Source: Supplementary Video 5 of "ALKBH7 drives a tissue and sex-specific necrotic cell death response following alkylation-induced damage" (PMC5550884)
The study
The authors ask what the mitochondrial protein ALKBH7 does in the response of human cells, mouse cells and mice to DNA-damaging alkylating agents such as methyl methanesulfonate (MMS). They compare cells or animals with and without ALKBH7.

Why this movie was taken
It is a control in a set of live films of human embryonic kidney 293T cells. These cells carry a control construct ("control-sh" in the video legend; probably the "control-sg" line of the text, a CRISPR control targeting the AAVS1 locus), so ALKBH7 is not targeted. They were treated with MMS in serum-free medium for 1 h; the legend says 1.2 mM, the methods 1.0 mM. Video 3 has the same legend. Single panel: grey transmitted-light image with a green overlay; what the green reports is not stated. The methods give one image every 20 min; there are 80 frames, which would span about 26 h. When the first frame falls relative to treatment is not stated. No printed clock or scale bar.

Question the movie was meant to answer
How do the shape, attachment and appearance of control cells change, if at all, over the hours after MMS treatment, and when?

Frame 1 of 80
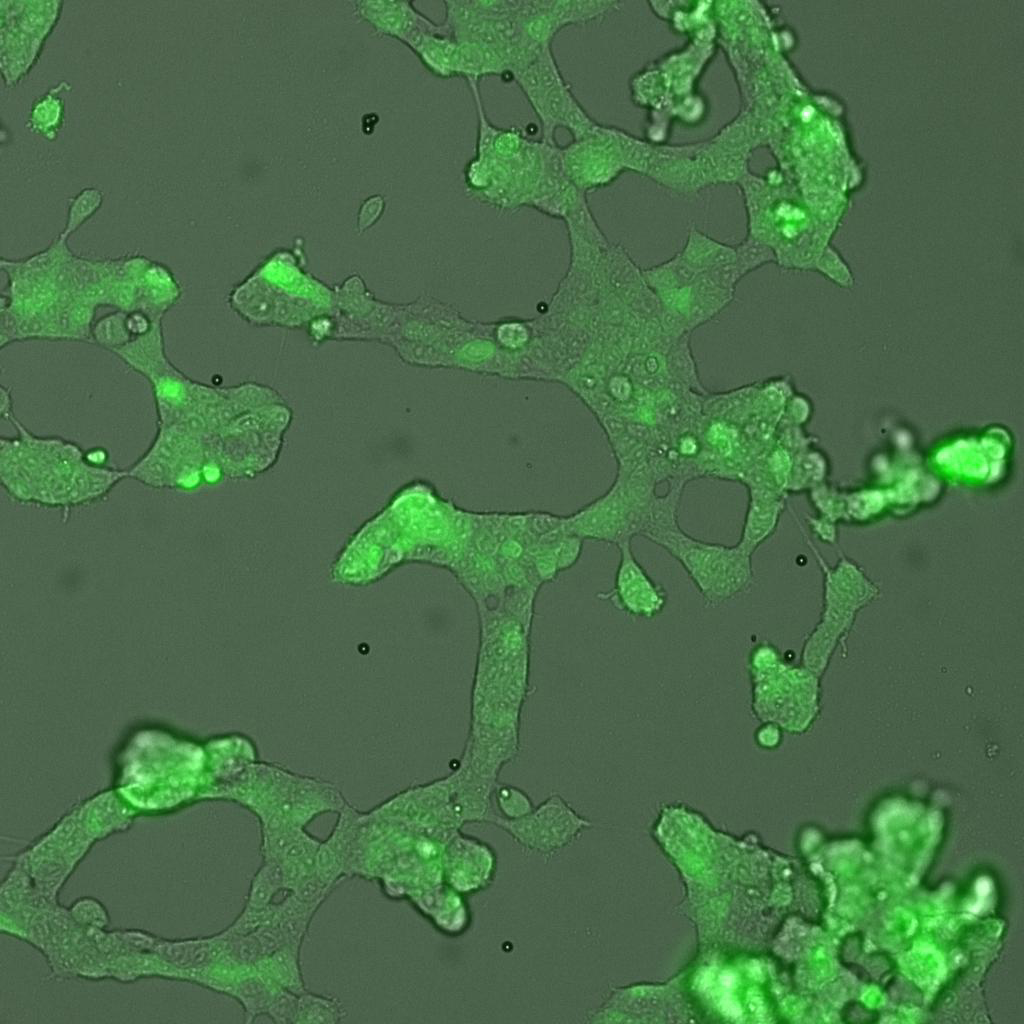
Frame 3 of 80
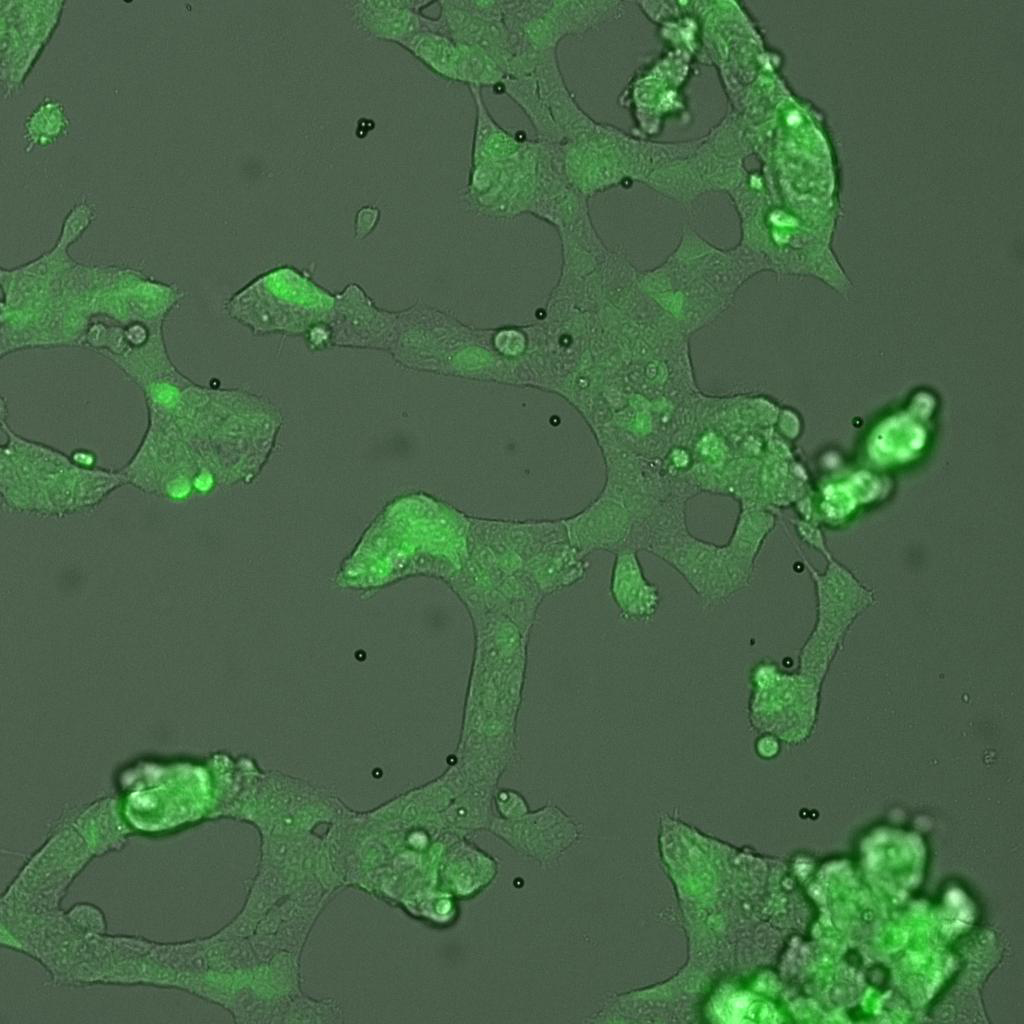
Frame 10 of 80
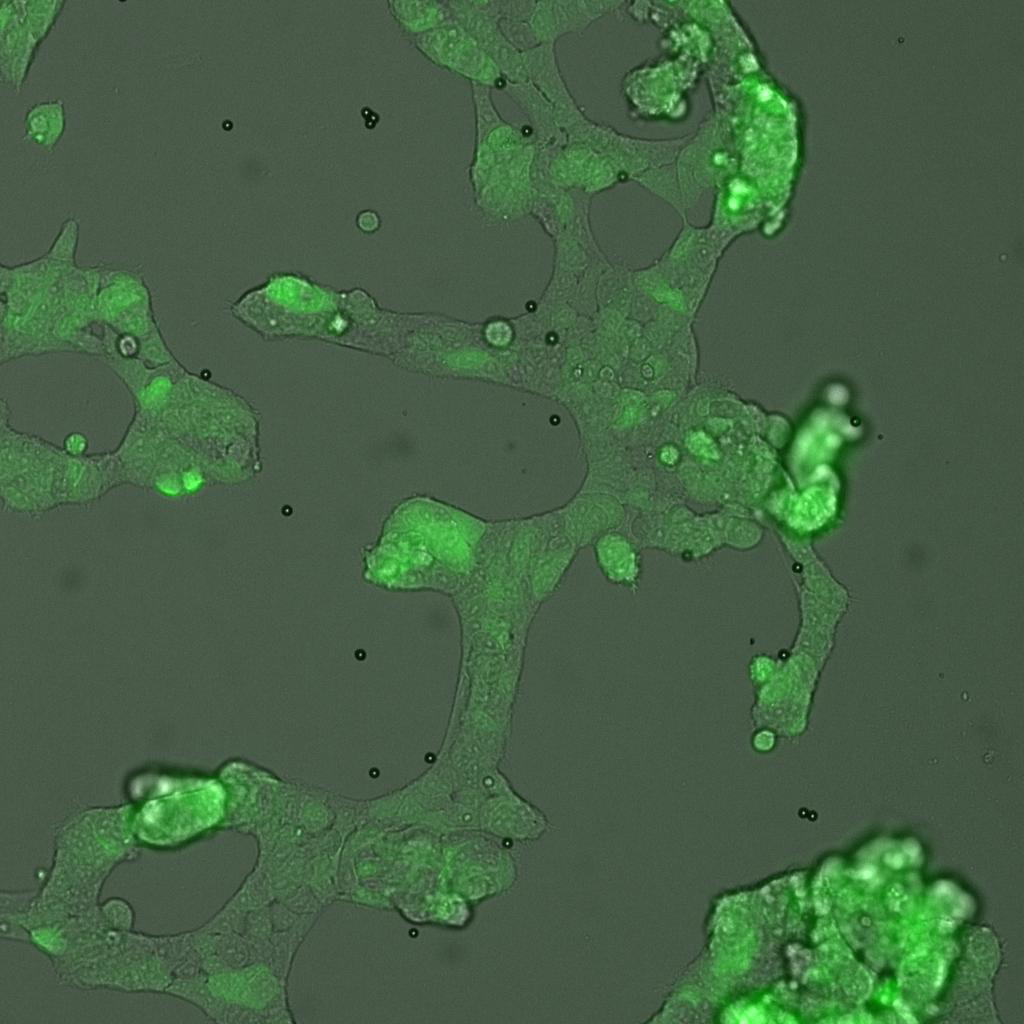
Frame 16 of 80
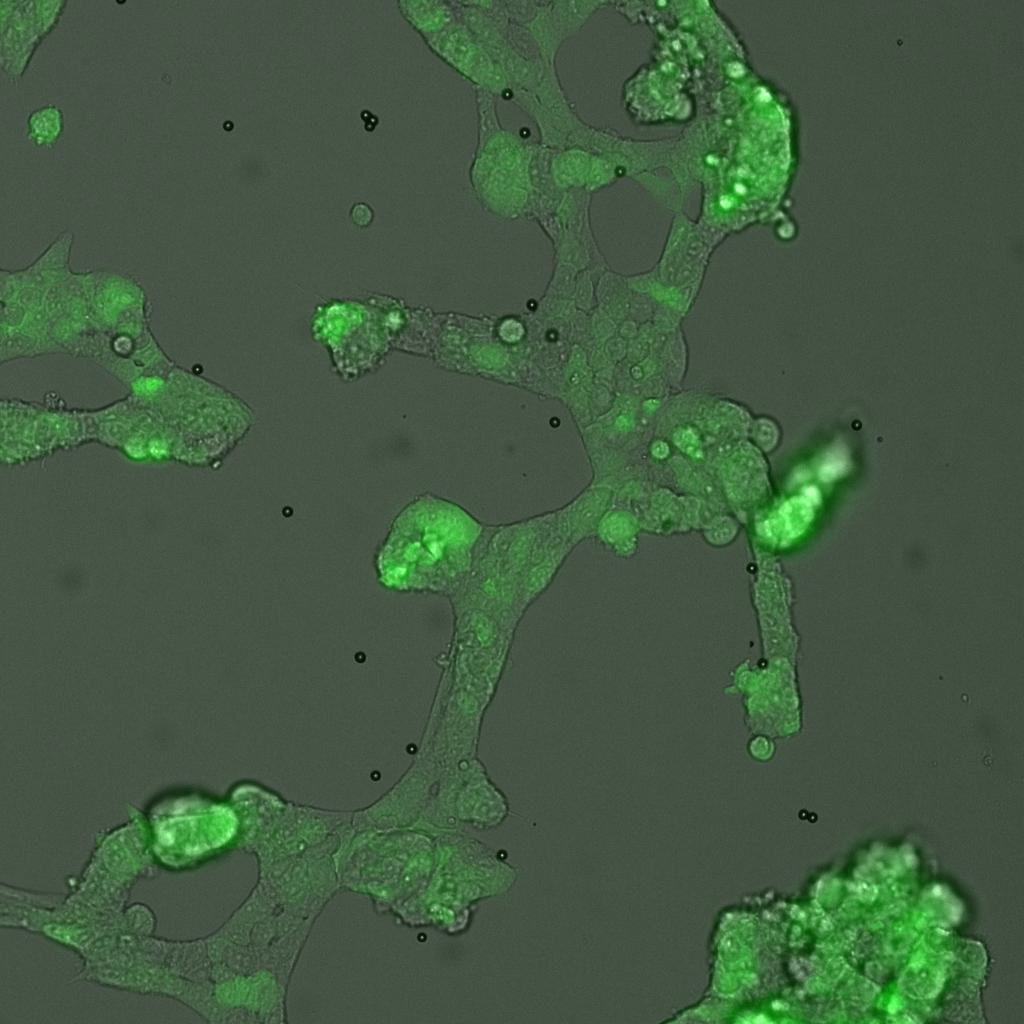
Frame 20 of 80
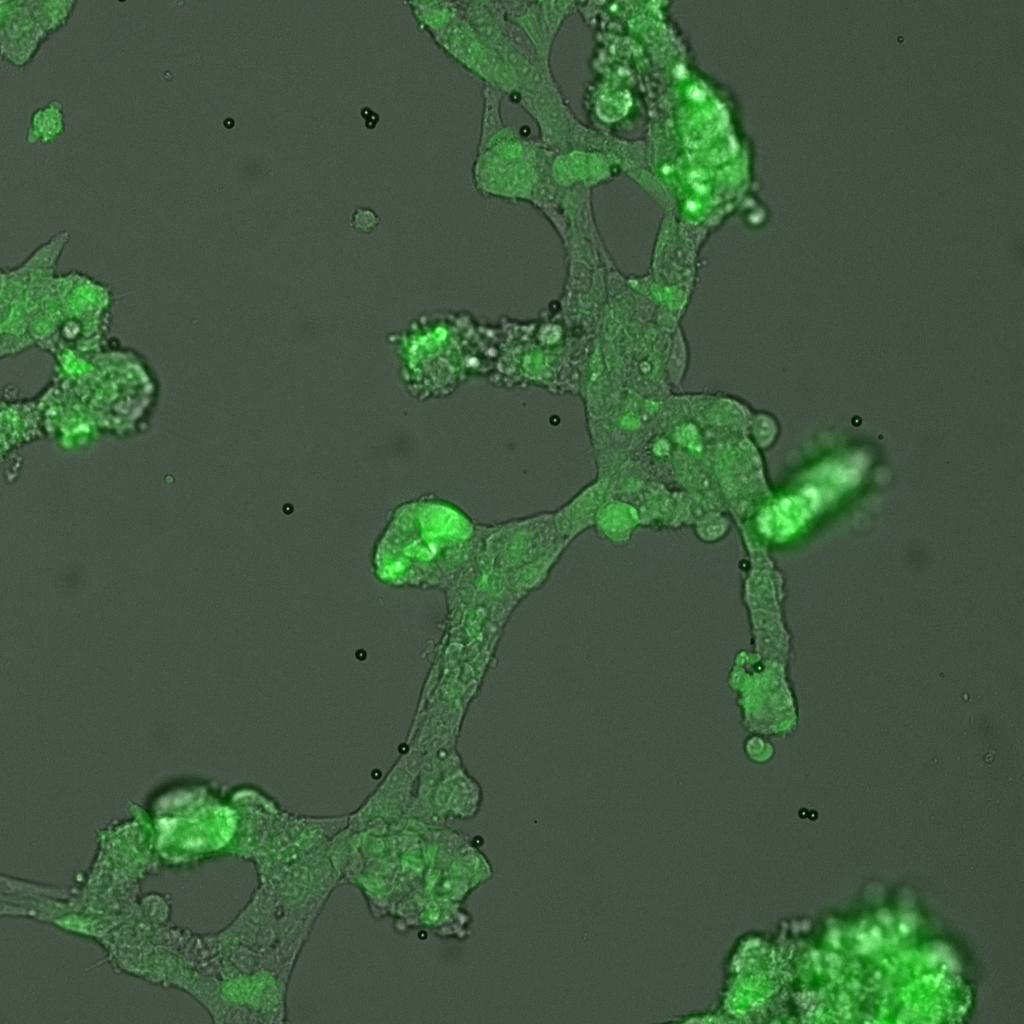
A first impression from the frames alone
An isolated cell shows no blebbing stage: it stays angular for about 15 h, then balloons and empties. Seen: while joined cells contract and become covered in persistent small blebs (about frames 12-37), this unattached neighbour keeps a compact, angular outline with signal. From about frame 46 it forms one smooth fluorescent balloon, which is empty by frame 66. Inference: blebbing and lysis may be separable. The carpet of blebs may need tension or signals shared through cell contacts, whereas ballooning is cell-autonomous. A small or already injured cell with little cortical tension is an alternative, and only one such cell is clear.

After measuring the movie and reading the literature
Lone cell blebs a little, swells, then bursts
A lone human cell poisoned with a DNA-damaging chemical was said to skip the surface-bubbling stage, but at full resolution it does form a few bubbles at about the time its joined neighbours do, though never their dense carpet, and then swells into one balloon that bursts.

First, what could not be tested: no film perturbs contact or tension, no membrane dye is shown, the green label is unidentified, and only four isolated MMS-treated control objects could be followed, two each in Videos 5 and 3.

The first reader proposed that an isolated cell skips blebbing, stays angular for about 15 h and then balloons, so blebs might need cell contact. At full resolution this cell is spiky in frames 1-5, as mock and ALKBH7-targeted cells also are. It spreads by about frame 7, contracts from 1846 to about 1245 px, and carries rounded blebs from frame 19, one lasting to about 31. Cord texture rises over the same period, from 3.1 at frame 16 to 5.6 at 23. The reader's own refutation condition, small blebs before frame 46, is met. Reduced stills and defocused frames probably hid them.

One part of the reader's contrast survives, and goes against a simple dismissal: the cell never gets a carpet. With matched measurement it is rougher than only 1-6% of cord tiles in frames 31-61, and both isolated cells of Video 3 are at or below the 31st percentile from frame 31. Stacked cords may exaggerate this, and I could not separate that effect.

Across the four isolated objects, discrete rounded blebs precede the balloon in two, a balloon or large lobe forms in three, and two empty. The Video 3 upper cell is nearly smooth in about 18-30 and never balloons; the Video 5 fragment shows fine protrusions that a mock cell also keeps. In the other direction, one round cell touching a cord tip balloons smoothly and loses signal by about frame 39 with little blebbing. Contact does not cleanly sort these behaviours.

The balloon is real in the target. It starts at frames 41-44, loses about a third of its green by the in-focus frame 62, and empties between 64 and 65 while whole-field signal does not fall. Leakage before rupture is an inference.

The paper reports necrosis in these films and defines it by swelling and rupture, plotting only population viability. A review opened here gives the same order, blebbing then rupture, for oncosis; MMS-type agents are known to deplete ATP and cause necrosis. I found no paper testing contact dependence.

Conclusion: most likely ordinary oncotic necrosis. 'No blebbing stage' is wrong for this cell; 'fewer blebs' is right, its cause untested. Low interest.

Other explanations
1. The carpet needs tension or signals through contacts: about 10%. For: 3 of 3 measured isolated cells are smoother than most cord tiles late on. Against: discrete blebs in 2 of 4 isolated objects; and 1 round cell touching a cord tip in Video 5 forms a smooth balloon from about frame 15 and loses signal between about 37 and 39 with little blebbing. The deciding test (contact or myosin perturbation, many cells) cannot be run on these films.
2. Geometry: one flat or round cell has few edges while cords stack overlapping cells, so cord texture is inflated; about 50% as a contributor. For: overlapping, partly out-of-focus cords. Against: cords were smooth before frame 16 with the same stacking. Not separable here.
3. Small or already injured cell: about 15% as a contributor. For: spiky, granular at frame 1. Against: mock and ALKBH7-targeted cells start spiky and spread; the target also re-spreads by frame 7.
4. Reduced stills and defocus hid the small blebs: about 85% as the reason for the first reader's 'no blebs'. It does not explain the missing carpet.
5. Bleaching or focus explains the emptying: under 5%.

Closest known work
Nearest: PMC3513597 (opened, passages), a review of oncosis: cytoskeletal disruption, then pressure-driven swelling 'resulting initially in blebbing and culminating in cell membrane rupture'. Same sequence; not MMS, no isolated versus joined comparison. Left as new: only the smaller number of blebs on a few isolated cells.
PMC5550884 (opened, passages): same movie; necrosis reported, not per-cell morphology.
PMC3889832 (opened, passages): MMS and MNNG deplete NAD and ATP and cause necrosis in L929 without apoptotic blebbing; no single-cell balloon sequence in the passages read.
PMC5752838 (opened, passages): swelling and explosive rupture in necroptosis; different trigger.
PMC7442491 (opened, passages): ALKBH7 necrosis mechanism; no bleb description found.
PMC3758302 (abstract only): swelling and blebbing are distinct processes, in neurons.
Searches for contact dependence found nothing matching; not exhaustive.

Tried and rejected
Contour-bump index failed its positive control. The first texture comparison eroded the target but not the cords; redone with matched erosion, same outcome. First crops missed the target. Two Video 2 crops held no trackable isolated cell. Integrated green of the Video 5 fragment was too noisy to time its lysis. Bleaching and focus tested and rejected for the emptying. My first draft said both isolated Video 3 cells bleb; close crops show the upper one nearly smooth in about 18-30, and this is corrected.

